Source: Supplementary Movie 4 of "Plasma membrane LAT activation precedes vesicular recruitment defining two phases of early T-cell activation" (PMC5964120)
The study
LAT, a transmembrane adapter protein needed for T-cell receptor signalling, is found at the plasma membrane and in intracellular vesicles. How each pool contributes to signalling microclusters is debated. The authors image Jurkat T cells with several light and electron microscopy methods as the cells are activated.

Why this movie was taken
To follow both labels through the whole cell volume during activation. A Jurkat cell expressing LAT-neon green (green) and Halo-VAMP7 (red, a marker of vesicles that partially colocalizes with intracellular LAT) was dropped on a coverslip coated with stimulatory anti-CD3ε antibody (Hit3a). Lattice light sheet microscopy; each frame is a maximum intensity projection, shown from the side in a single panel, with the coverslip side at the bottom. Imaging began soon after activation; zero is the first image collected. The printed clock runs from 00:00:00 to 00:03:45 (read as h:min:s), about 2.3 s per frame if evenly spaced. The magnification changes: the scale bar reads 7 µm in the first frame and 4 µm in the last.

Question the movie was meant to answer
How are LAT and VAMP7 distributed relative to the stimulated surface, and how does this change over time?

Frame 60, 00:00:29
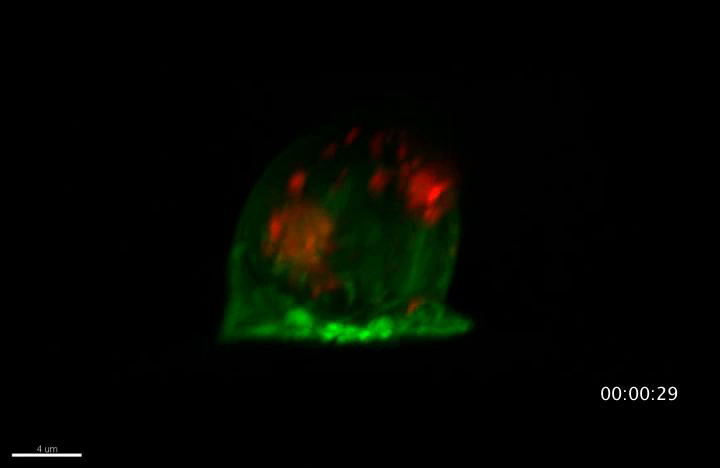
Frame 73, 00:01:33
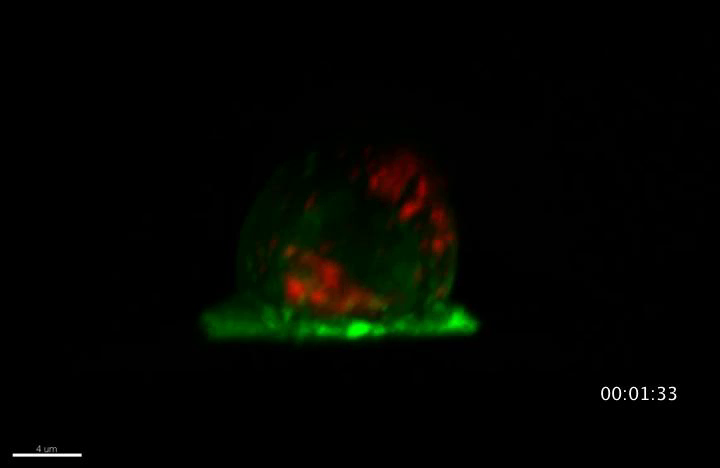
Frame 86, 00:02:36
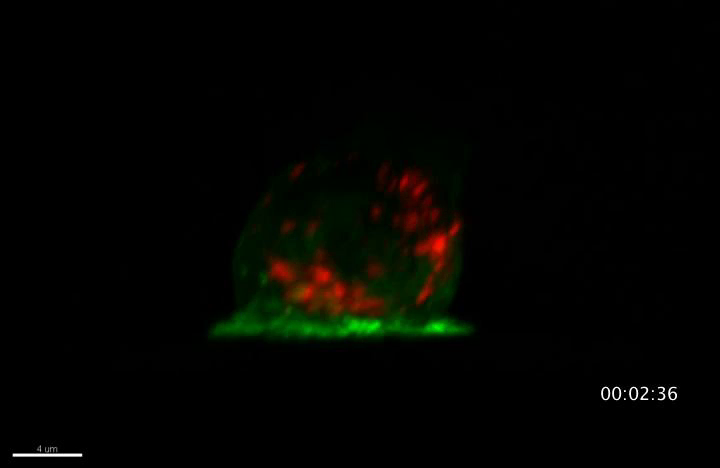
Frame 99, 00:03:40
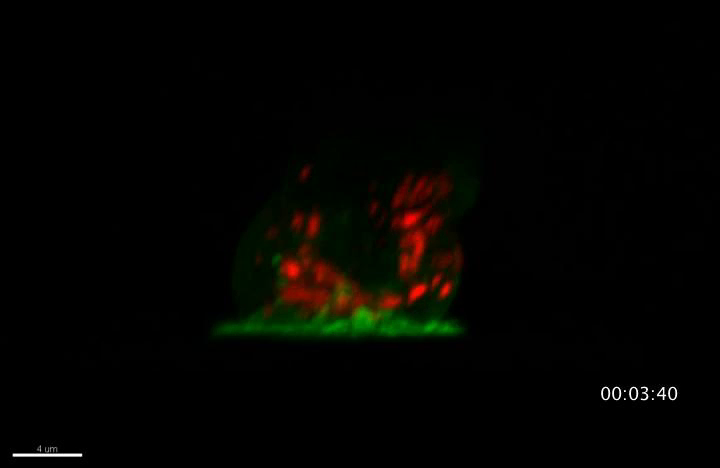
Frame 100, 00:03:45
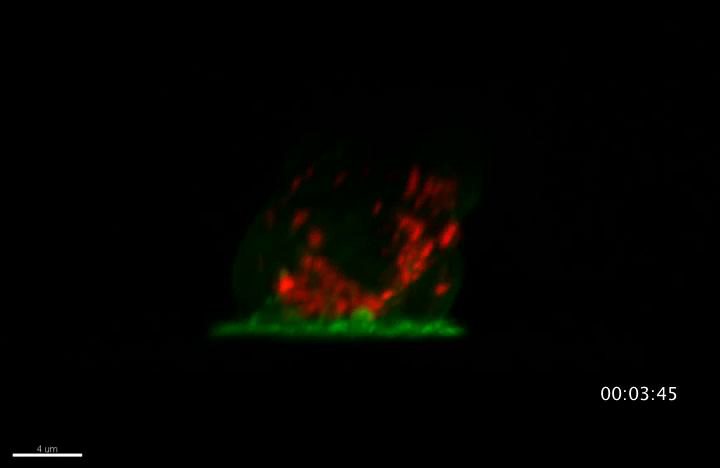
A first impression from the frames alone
A LAT focus rises above the contact and a brief LAT arch extends 2–2.5 µm into the VAMP7 group. Seen: from about 191 s a central LAT focus stands above the contact band. A thin LAT arch rises beside it from about 205 s, crosses the lower VAMP7 group by 220 s and is mostly gone at 225 s, while VAMP7 overlaps the top of the focus. Known: other T-cell work reports membrane invagination at the synapse centre when the centrosome is pulled in by end-on microtubule capture. Inference: this could be such a tubule or invagination, internalizing LAT, a vesicle docking site, or an ordinary fold. Arising after vesicle arrival, it raises the possibility of membrane moving from contact to vesicles, not the reverse.

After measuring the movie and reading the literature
A brief LAT-labelled loop above the T-cell contact
In one activated T cell a thin loop of LAT-labelled material rises about 2.5 µm above the contact and is gone 5 s later; strands of similar brightness also appear before the vesicles come down, so it is most simply a passing fold or flare, and nothing in the movie shows that membrane is taken up.

What the loop is made of, whether it joins the contact, and which way it moves cannot be tested here: each frame is a projection with two labels. What follows rests on 1 event in 1 cell.

The T cell sits on an activating surface, with LAT bright in a thin band at the contact and VAMP7 vesicles in two groups above. Near the end a LAT focus bulges about 1.1-1.35 µm above the band, and a thin LAT loop grows beside it. It starts at 201 s, is clearest at 206 s, stretches and thins, shows a bright apex 2.65 µm up at 221 s and is gone at 225 s. It changes coherently over five frames, so it is not compression noise. The first reader's heights and times are right.

The biological weight put on it does not hold. Fine LAT structures above the contact, normalised to contact brightness, are as strong and cover more area at 39-44 s, when the lower edge of the VAMP7 group is still over 3 µm up, and recur at 74, 88, 176 and 196 s. 'Vesicles arrive, then membrane rises' therefore says nothing about direction. Against this reading, most of the preceding minute is quiet, so the loop does stand out locally.

Its place is also uncertain. In Movie 5, a slightly different view of the same cell, a loop with similar timing lies on the other side of the focus. If it is the same object it shifts 27-61 px, against 5 px or less for the focus and 4-10 px for the left lower vesicles in frames 96-99, which would put it at another depth. But Movie 4 has weaker LAT wisps right of the focus at four of the five time points that could be the Movie 5 loop instead, and the time matching is only moderate. The apex overlaps some VAMP7 in both views, so contact with a vesicle remains possible.

The paper text read does not mention this loop; Fig. 3a ends at 191 s. It reports the same kind of event at 5 min: LAT flares with plasma membrane lifting towards a VAMP7 vesicle, and names endocytic traffic as an alternative. I saw no loop this large in sampled frames of three other cells. T-cell endocytic tubules studied elsewhere are mostly LAT-negative, and how LAT is internalized is unresolved.

An ordinary fold or strand is most likely (60%), then a flare of the published kind (22%), a tubular endosome (9%) or an inward tubule (8%). The raw volume, slice by slice at 201-225 s, would settle whether the loop joins the contact and touches a vesicle.

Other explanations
1. VAMP7-associated LAT flare with local lifting of plasma membrane, as in the paper's Fig. 6b (22%). For: yellow/orange apex in both views, lifetime about 20-25 s, vesicles nearby. Against: 2.65 µm is taller than the lifts shown in Fig. 6; no single vesicle was followed.
2. Inward tubule or invagination from the contact, pulled by microtubules/dynein or endocytic (8%). For: grows inward from the band, near the vesicle group the paper links to the MTOC; follows a quiet minute. Against: no microtubule, membrane or uptake label; equally strong structures before vesicle arrival; in GRAF1/Cdc42 T-cell tubules LAT was mostly absent (PMC6912536).
3. LAT-positive tubular endosome crossing the group, never joined to the surface (9%). For: breaks into pieces at frame 98. Against: seems to grow from the band at frames 95-97.
4. Compression, deconvolution or splice artefact (1%). Against: coherent over five frames; loop-like signal in a separately rendered movie.

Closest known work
Nearest: PMC5964120 (source, opened): same labels and method; LAT flares with membrane lifting at VAMP7 contacts, and endocytosis named as an alternative. What is left as new: one taller, earlier loop, with no vesicle tracked to it and no mechanism.
PMC6912536 (opened, passages): tubular plasma-membrane invaginations in activated T cells carry TCR; only 11 ± 14% of Cdc42-Q61L-induced tubules in activated cells were LAT-positive.
PMC5913236 (opened, passages): clathrin-independent TCR uptake into a mobile flotillin network; no LAT loop in the passages read.
PMC7916135 (opened, passages): surface LAT is internalized and returned to the synapse, VAMP7 acting in the anterograde step; mechanism of LAT internalization 'still unresolved'.
PMC6608937 and PMC6261991 (search listing only): dynein and centrosome movement to the synapse.
The synapse-centre invagination with end-on microtubule capture named by the first reader (I recall a 2013 JCB paper by Yi and colleagues) did not come up in two searches and was not opened: a lead, not a test.

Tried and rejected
Fixed-threshold height of connected LAT signal saturates at the 4.1 µm window in many frames before about 70 s, because cell body and side walls join the band; only late frames were used, and the brightness-normalised top-hat replaced it. The top-hat catches any fine LAT structure, not only loops, so it shows comparable structures, not identical ones. The automatic high-band peak in Movie 5 found the loop apex only at the frame matched to 99. Movie 5's overlaid spots and LAT surface hide part of the LAT; spots were masked. The angle between views was not solved, so no depth in µm is claimed. Red-pattern time matching used correlations of only about 0.7-0.8, with close runners-up. Reading the Movie 5 loop as the weaker wisps right of the focus in Movie 4 cannot be excluded; equal apex brightness (65 vs 63) and no such wisp peak at frame 96 favour the match.

